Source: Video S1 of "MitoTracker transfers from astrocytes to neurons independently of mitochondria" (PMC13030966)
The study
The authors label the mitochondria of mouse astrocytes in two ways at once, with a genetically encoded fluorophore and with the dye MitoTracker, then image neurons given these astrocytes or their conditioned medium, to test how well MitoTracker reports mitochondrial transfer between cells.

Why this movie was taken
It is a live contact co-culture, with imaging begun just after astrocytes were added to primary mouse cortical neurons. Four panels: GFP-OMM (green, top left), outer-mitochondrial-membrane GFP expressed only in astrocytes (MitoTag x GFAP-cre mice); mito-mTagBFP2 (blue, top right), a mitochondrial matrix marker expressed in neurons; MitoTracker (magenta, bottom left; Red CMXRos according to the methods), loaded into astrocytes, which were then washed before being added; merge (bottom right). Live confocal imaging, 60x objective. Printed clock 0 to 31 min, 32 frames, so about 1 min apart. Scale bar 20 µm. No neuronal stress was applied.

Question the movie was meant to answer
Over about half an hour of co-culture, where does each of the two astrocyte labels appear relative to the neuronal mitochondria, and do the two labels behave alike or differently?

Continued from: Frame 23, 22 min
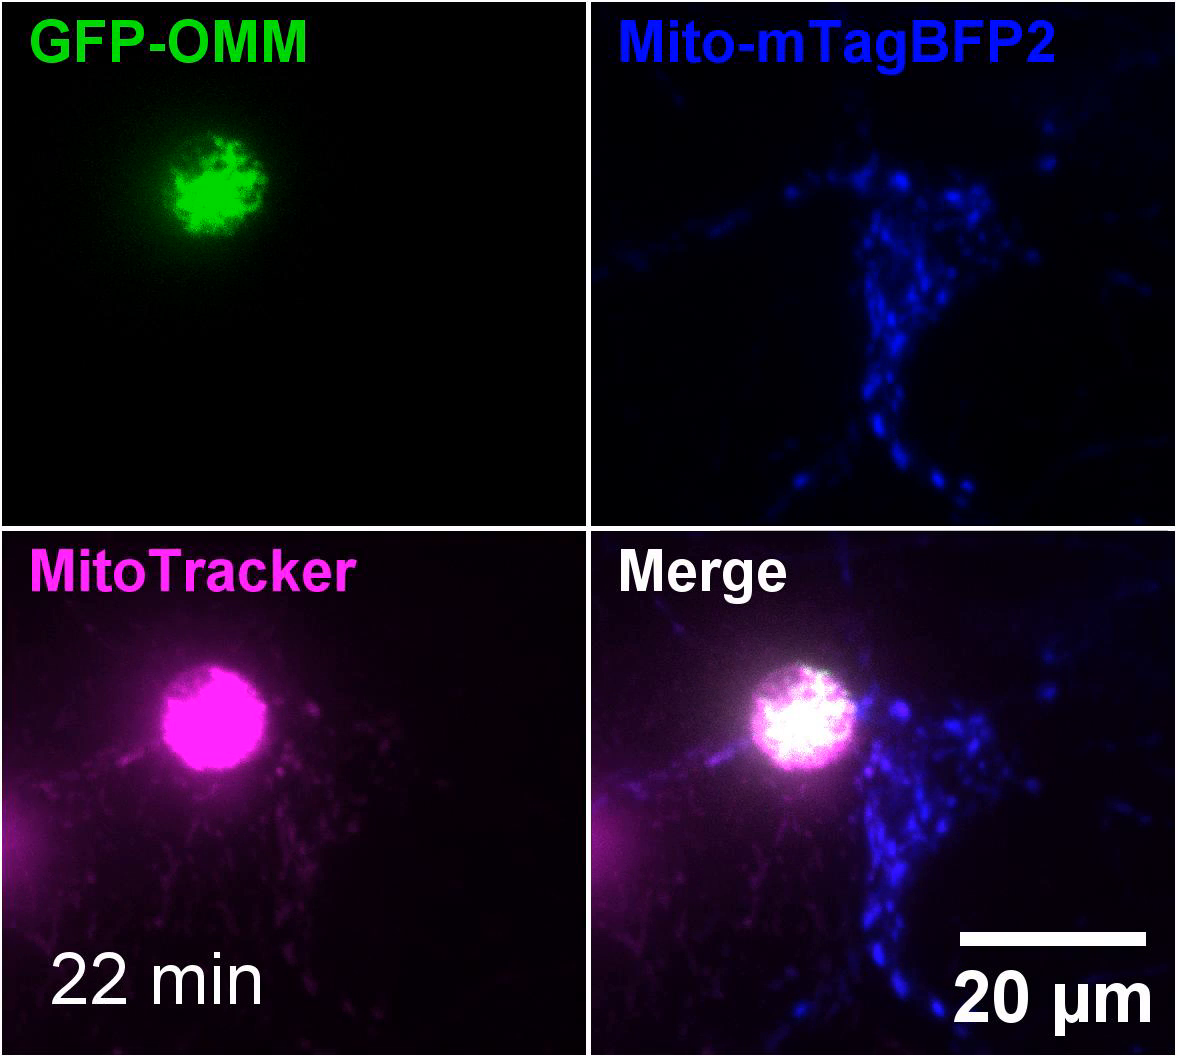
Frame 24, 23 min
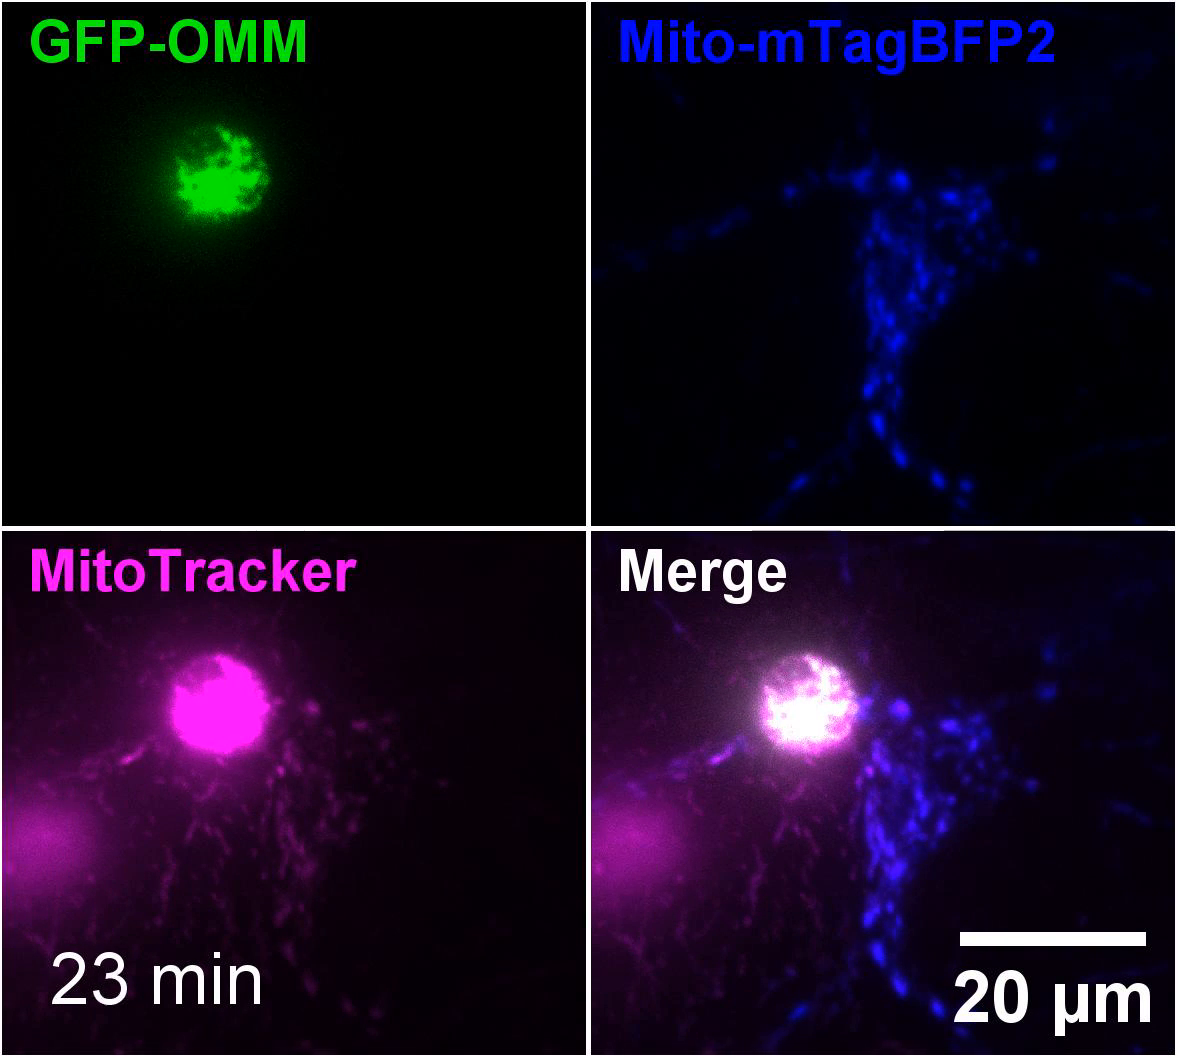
The neuron's resident mitochondria are still accumulating MitoTracker, by roughly half again within a minute. Those beside the astrocyte in the neurite, along the near side of the soma and down the thick process brighten most, and a few on the far side become slightly clearer while mTagBFP2 stays similar or slightly dimmer. Dye per mTagBFP2 signal on mitochondria more than 18 µm from the astrocyte is still only about half that on those within 15 µm. The donor-side bias noted at 22 min therefore persists, which suggests that much of the free dye comes from the donor side.

Mitochondria in the probable neighbouring cells gain dye too, resolving into branching threads. A small focus shift toward the adherent layer may sharpen them, since the astrocyte's section narrows slightly. The second cell's haze returns, however, so reduced haze cannot explain the continuing gain.

The still-round astrocyte shifts only about 1–1.5 µm, with both labels and their notch moving together. Its saturated MitoTracker could hide dye loss, so the source remains unproven. No GFP-OMM appears outside it.

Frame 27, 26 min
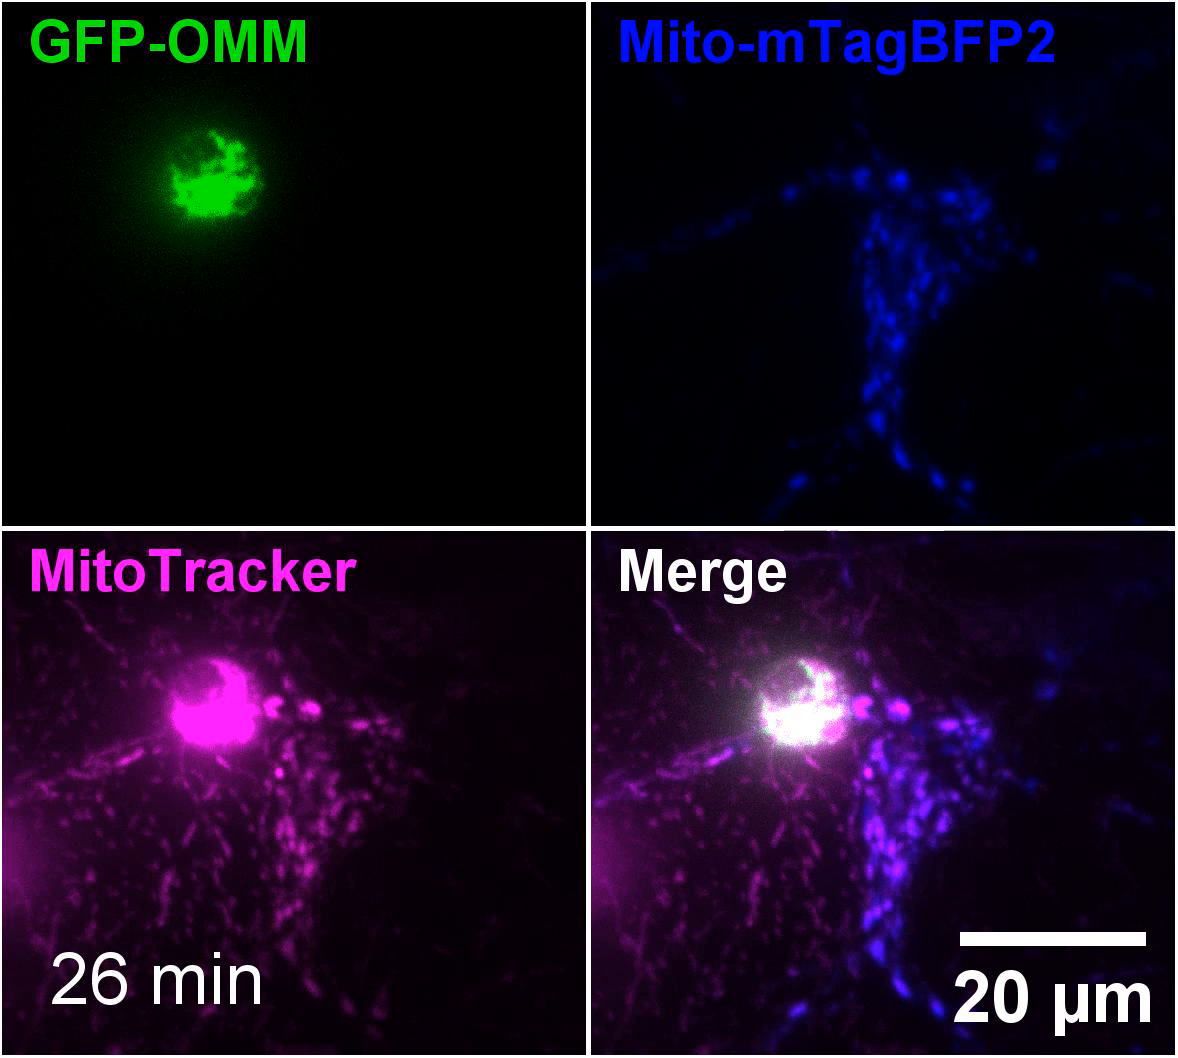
The neuron's mitochondria are loading MitoTracker much more strongly, with the clearest gain between 24 and 26 min, when the signal roughly doubles. Dye now marks much of the mTagBFP2-labelled network in the soma and thick process. The brightest organelles include two at the top of the soma beside the astrocyte; both were already present as mTagBFP2-marked mitochondria at 23 min, so they are resident organelles gaining dye, not new arrivals. The mTagBFP2 changes little. A focus shift may help at 25 min, when the astrocyte's section narrows, but dye still rises at 26 min as that section partly widens.

Unmarked neighbouring cells load too. Dye per mTagBFP2 signal on mitochondria more than 18 µm from the astrocyte is only about a third of that on those within 15 µm, a stronger bias than at 23 min. This favours a donor-side source of free dye, with potential-driven uptake, but does not prove it.

One compact dye-rich spot on the near side of the soma, distinct from 24 min, also sits on an mTagBFP2-marked mitochondrion and carries no visible GFP-OMM, so it too is a resident organelle. GFP-OMM stays in the round astrocyte, whose widening dim region appears in both labels and so gives no measure of dye loss.

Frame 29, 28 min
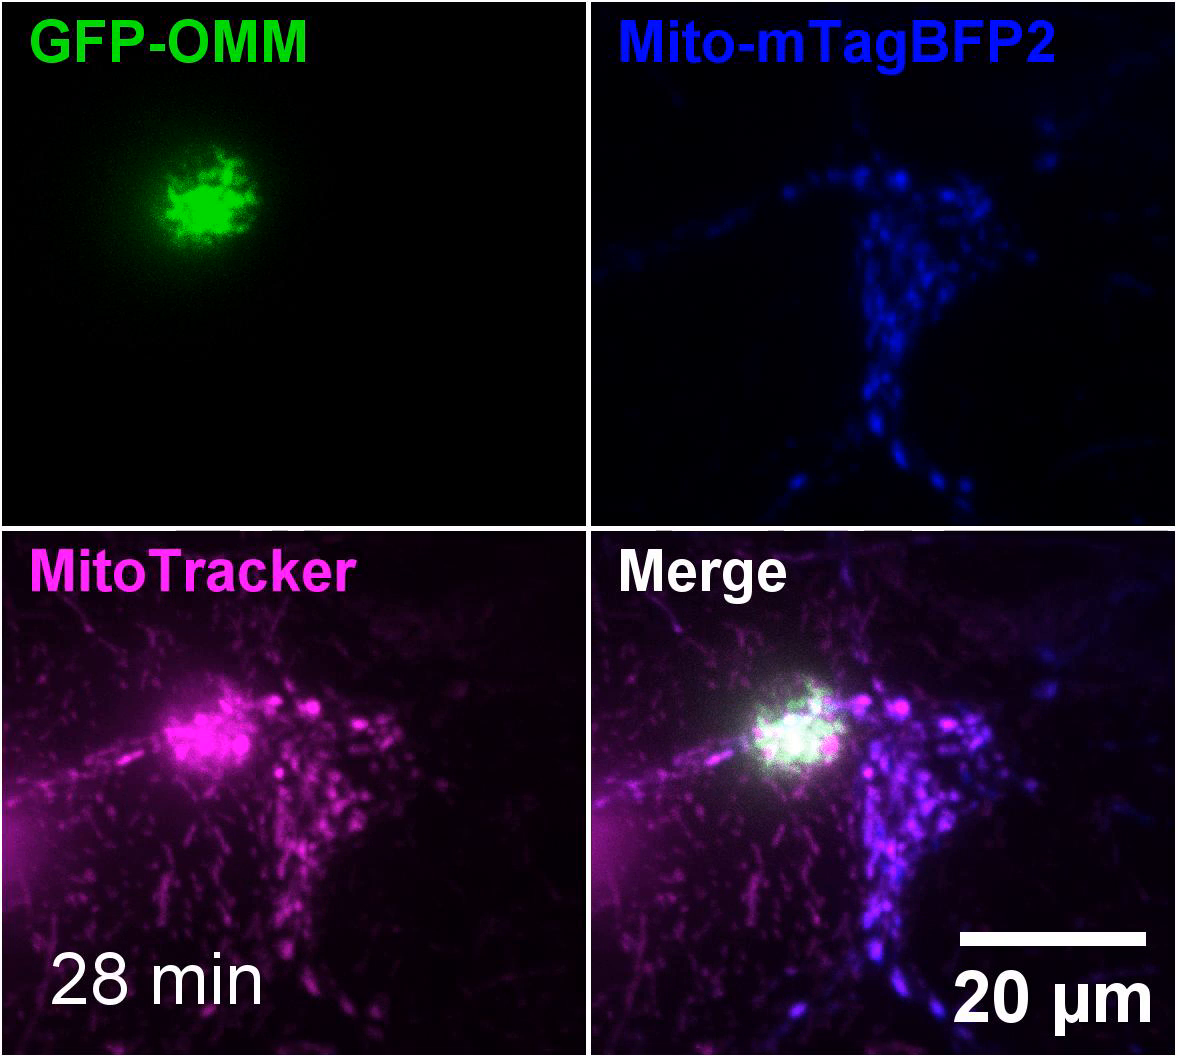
The astrocyte is losing MitoTracker signal while its mitochondria keep GFP-OMM, as expected if dye escapes but the membrane protein stays put. The cell shifts about 2 µm across the neurite between 26 and 27 min and then stays in place, and its GFP-OMM pattern is nearly the same at 27 and 28 min. Across that same minute the saturated share of its MitoTracker, within the GFP-OMM-bright mitochondria, falls from about four fifths to two fifths and separate granules appear. A changed slice is therefore an unlikely cause, although saturation hides when the loss began, bleaching could contribute, and saturated GFP-OMM could hide its own decline.

The neuron's mitochondria keep gaining dye, but more slowly than at 24–26 min, and now more clearly on the far side of the soma and down the thick process, with mTagBFP2 similar or slightly dimmer. The dye-rich chain between astrocyte and soma matches mTagBFP2-marked organelles already in the neurite, so it is not evidence of a bridge or of mitochondria crossing. No GFP-OMM appears in the neuron.

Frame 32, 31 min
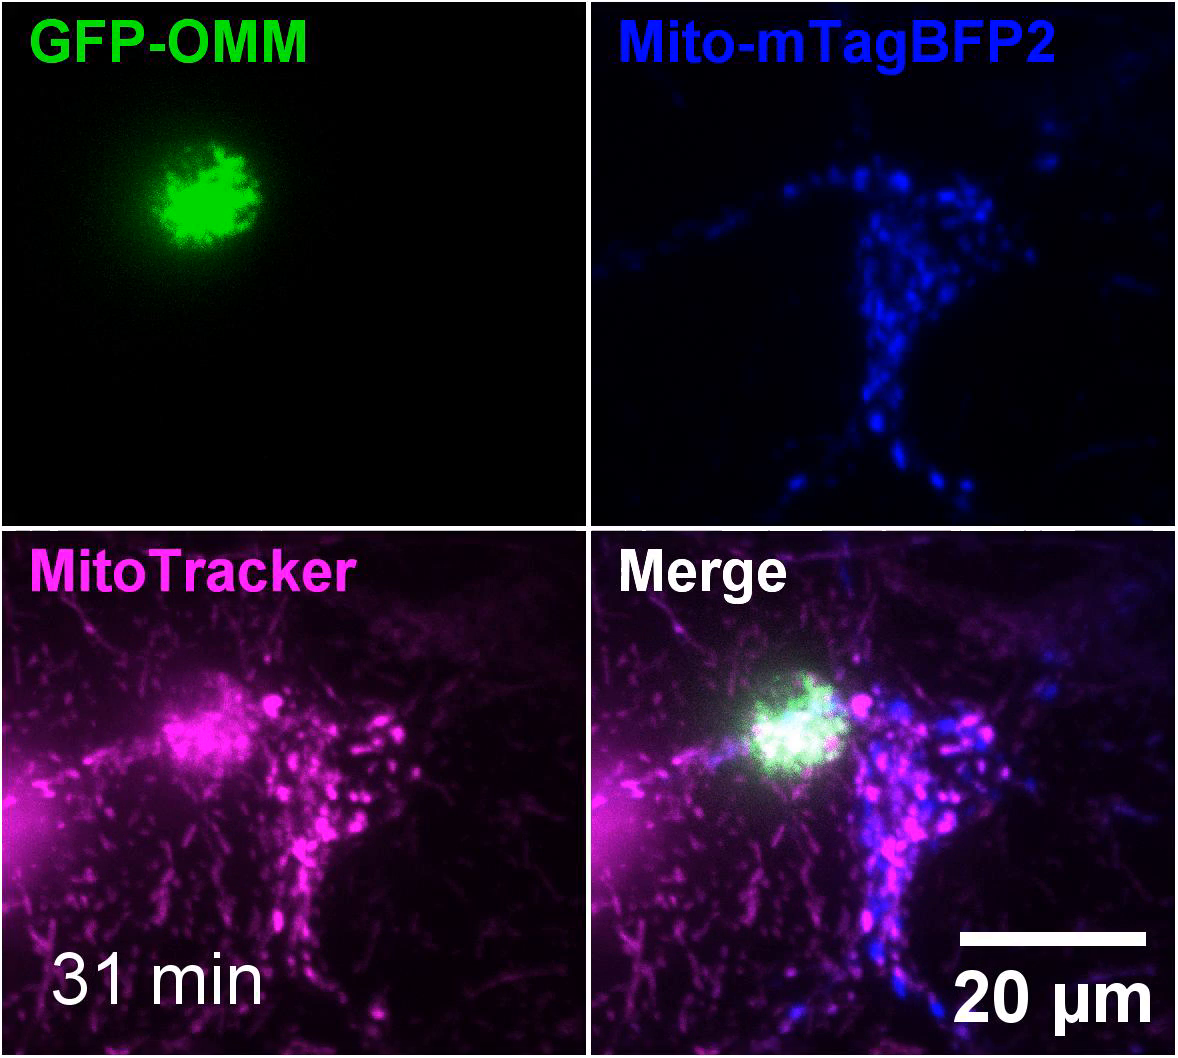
Individual neuronal mitochondria now part ways: many lose MitoTracker abruptly while neighbours keep or gain it. Between 28 and 30 min about a third of the marked organelles I could follow lose more than 30% of their dye. One large organelle at the top of the soma falls from saturation to about a third within two minutes, while its mTagBFP2 barely changes. Nearly all dye spots still lie on mTagBFP2-marked mitochondria, so the poorer match of the two labels reflects uneven dye content, not new arrivals. Some mitochondria probably depolarise and release unbound dye that polarised ones recapture. Light damage is a possible trigger: in another cell type, laser-excited CMXRos caused loss of membrane potential (PMC6009383).

The astrocyte stays in place with a steady GFP-OMM pattern as its dye thins further at 29 and 30 min, strengthening donor dye loss, although bleaching could contribute. A few bright spots over it belong to mTagBFP2-marked beads of the neurite below. At 31 min all labels brighten together by about 1.35–1.4 times, so that step is not uptake.

Over half an hour the labels part: MitoTracker reaches resident mitochondria in marked and unmarked cells, whereas GFP-OMM is seen only in the astrocyte. This favours free-dye transfer, although rare organelle transfer below detection cannot be excluded.

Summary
Astrocyte mitochondria carry two labels held in different ways: GFP-OMM is anchored in the outer membrane, whereas MitoTracker is a small cation that membrane potential draws into the matrix. At 0 min the neuron shows neither label. A round, double-labelled astrocyte appears beside it at 2 min, and a second cell with MitoTracker but no visible GFP-OMM comes into focus by 10 min. Both remain rounded and unspread.

A trace of MitoTracker appears on the neuron's own mTagBFP2-marked mitochondria from about 11–13 min, some of it 25 µm or more from the loaded cells, and can be followed organelle by organelle from 16 min. By 22 min dye also clearly stains mitochondria in unmarked neighbouring cells or neurites, and the largest rise in the neuron comes at 24–26 min. From 27–28 min the astrocyte's dye thins to granules while its GFP-OMM pattern stays steady. At 29–30 min some neuronal mitochondria abruptly lose dye as others gain it. GFP-OMM remains confined to the astrocyte throughout. Free dye, recaptured by polarised mitochondria, best explains this. The donor-side bias and donor dye loss point to the loaded cells as a source, but carry-over in the medium was not excluded.

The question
The two labels behave differently. MitoTracker comes to overlie neuronal mitochondria that were already present, at the limit of detection from 11–13 min, faintly but firmly at 16–17 min, clearly by 22 min and strongly by 26 min, and it also enters unmarked cells. GFP-OMM never appears outside the astrocyte. The movie answers this clearly for what is detectable: 0–10 min gives the baseline, 22 to 28 min the best overlap, and 30 min the final contrast, because all labels brighten together at 31 min. In the paper's conditioned-medium movie, MitoTracker likewise accumulates in a neuron over about an hour while GFP-OMM stays at background, so an intact astrocyte in contact is not required for the dye to arrive.

It answers only partly how the dye moved or whether any mitochondria transferred. This is one neuron in one plane, dim GFP-OMM could be missed, the second cell lacks visible reporter, and donor dye is saturated for most of the movie. Dye spread does not by itself mean organelle transfer: in an earlier study, recipients gained MitoTracker Red even from red blood cells (PMC10917768). That study found that contact was needed, which differs from the conditioned-medium result here.

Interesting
1. A loaded cell lacks visible GFP-OMM even in focus (10–15 min). It could be an unrecombined astrocyte or another glial type, so MitoTracker alone would overcount transfer even without leakage. The absence is fairly certain, the identity is not. Test: GFP immunostaining with glial markers, or sorting GFP-positive donors.

2. Recipient staining rises most at 24–26 min, and donor dye visibly falls from 27–28 min, while the astrocyte stays in place with a steady GFP-OMM pattern. Donor mitochondria might depolarise, perhaps from light exposure, and release dye. Confidence is moderate that donor dye signal falls, but low about its cause, because saturation hides the start and bleaching may contribute. Test: unsaturated z-stacks at varied light doses, FCCP applied to donors, and dye-only medium controls.

3. At 28–30 min about a third of the marked neuronal mitochondria that could be followed lose more than 30% of their dye, some within a minute, while their mTagBFP2 mostly persists and neighbours gain dye. Single organelles may be depolarising, perhaps from light acting on the dye, and much of the transferred dye may be held by potential and not yet bound to thiols. Confidence is fairly high that dye redistributes and low about the cause. Test: image under reduced light, add TMRM at non-quenching dose to dye-free cultures under the same light, and capture the channels simultaneously.

